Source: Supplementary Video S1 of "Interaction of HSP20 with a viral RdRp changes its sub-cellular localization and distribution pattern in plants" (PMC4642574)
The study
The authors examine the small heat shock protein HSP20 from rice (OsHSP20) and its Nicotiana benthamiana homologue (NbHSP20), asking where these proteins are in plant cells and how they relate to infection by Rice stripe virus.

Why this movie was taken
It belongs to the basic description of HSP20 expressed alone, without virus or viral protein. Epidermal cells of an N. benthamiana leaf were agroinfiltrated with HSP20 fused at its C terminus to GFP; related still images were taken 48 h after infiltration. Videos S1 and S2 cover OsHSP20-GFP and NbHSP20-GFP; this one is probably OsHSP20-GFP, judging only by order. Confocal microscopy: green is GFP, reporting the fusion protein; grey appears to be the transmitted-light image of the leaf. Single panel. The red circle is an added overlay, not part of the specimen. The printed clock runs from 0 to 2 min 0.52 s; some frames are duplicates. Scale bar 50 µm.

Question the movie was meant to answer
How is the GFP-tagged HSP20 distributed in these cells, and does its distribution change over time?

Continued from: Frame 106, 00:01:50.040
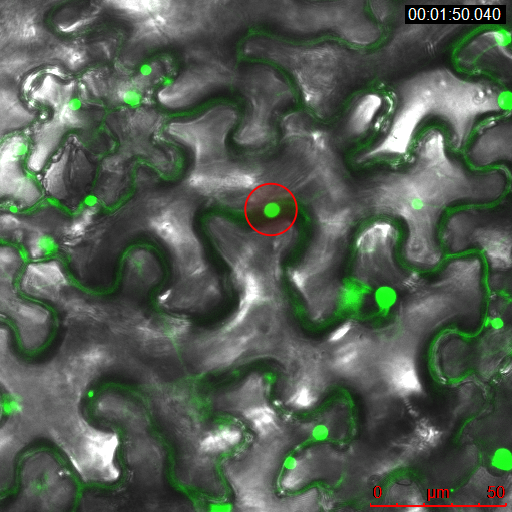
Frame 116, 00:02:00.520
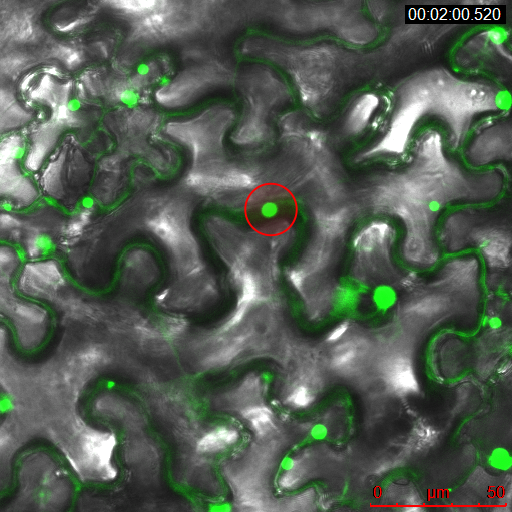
The circled HSP20 body remains parked: it moves with the leaf's roughly 1 µm drift and no further, staying compact beside the wall. Its stop has now lasted over 25 s, which favours lodging or a quiet zone of cytoplasm over a brief pause.

Other halted bodies restart. The lone body to its right had a faint HSP20 strand reaching toward the wall, and moves that way at about 0.45, then 0.95 µm/s, ending near the peripheral cytoplasm. The small lower-left body follows its wall around a lobe at roughly 1.1, then 0.7 µm/s. Their halts were therefore pauses, as expected if bodies intermittently engage local streams, probably driven by actin and myosin. The irregular lower-left clumps look more compact, but are partly out of view.

The large pair keeps its place but not its look: one member has lost its bright core and become diffuse, while the other is rounder and almost 9 µm wide. Over the two minutes sampled, HSP20's distribution changes mainly by relocation of persistent bodies, while the dilute cytoplasmic pool keeps its pattern; the slow blurring of some bodies is probably in large part focal. What drives the transport, and whether molecules exchange with the pool, remains untested.

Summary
In these pavement cells, HSP20-GFP occupies a dilute pool tracing the lobed cytoplasm and bright bodies about 2–8 µm wide. The bodies, probably oligomer-rich assemblies, appear to be carried by local cytoplasmic streaming, likely actin–myosin driven. From 0 to 36.680 s the circled body moved into a nearby lobe, mostly below 1 µm/s with one faster run. At 41.920 s it met a small body that had been resident at the lobe tip, was backing away by 47.160 s, and was back at its starting junction at 68.120 s. By 78.600 s it had crossed the cell, reaching more than 6 µm/s if it was the same body, probably along a strand like the one visible there from 47.160 to 62.880 s. It then made a last fast run along the peripheral cytoplasm and was parked by 94.320 s, staying there to 120.520 s. Others crept, paused or restarted, and a compact lower-left body became a loose, travelling patch from 20.960 s. The large pair kept its place, but from about 50 s one member dimmed and became diffuse while the other widened from about 7.5 to almost 9 µm.

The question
The movie answers this partly. Distribution is clear from 0 s: HSP20-GFP is in a thin peripheral, cytoplasm-like layer, some strands, and discrete bodies. This fits a later description of OsHSP20 as a cytosolic protein that forms cytoplasmic granules (PMC6987133). Over two minutes it changes mainly because persistent bodies relocate. Slow movement shows at 0, 20.960, 31.440 and 47.160 s; comparison with 120.520 s shows the long displacement, followed through 62.880–94.320 s. The companion movie also shows bodies beside a thin layer, one of them starting to travel after a long rest. Fading or loosening bodies could mean dispersal, but several in unconnected cells blur over the same period, so defocus is likelier. One optical plane, without nuclear, membrane or actin markers, cannot establish nuclear content, exact compartment, motor or exchange with the pool. Without free GFP or lower expression, HSP20-specific assembly is unproven, and OsHSP20 identity rests on video order.

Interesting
First, transport is stop-and-go and local: one body runs at micrometres per second while others barely move. Its top speed exceeds mean organelle speeds in this species (0.6–1.5 µm/s, PMC4591342) but not that of a tobacco myosin XI (7 µm/s, PMC3437519). This could reflect intermittent engagement with streaming cytoplasm. I am confident of the motion, less so of the cause. Image actin with the bodies, and add latrunculin B or inhibit myosin XI.

Second, bodies meet without lasting fusion: the circled one joined a neighbour at 41.920 s and was separating at 47.160 s. Heat shock granules of an Arabidopsis small HSP, by contrast, repeatedly fused on contact (PMC7396158). The bodies here may be gel-like or membrane-bounded, or merely have overlapped in depth. Confidence is low to moderate. Fast z-stacks would test contact; half-body photobleaching would test internal mobility.

Third, bright caps of HSP20 form where a body meets wall or strand cytoplasm and stay behind or vanish when it leaves: under the lower-lobe body at 10.480 s, and around the circled body between 31.440 and 36.680 s and again between 62.880 and 68.120 s. They are probably cytoplasm gathered at the contact, not part of the body. Confidence is moderate. Co-express a free cytosolic marker: if it fills the caps but not the bodies, the caps are ordinary cytoplasm.

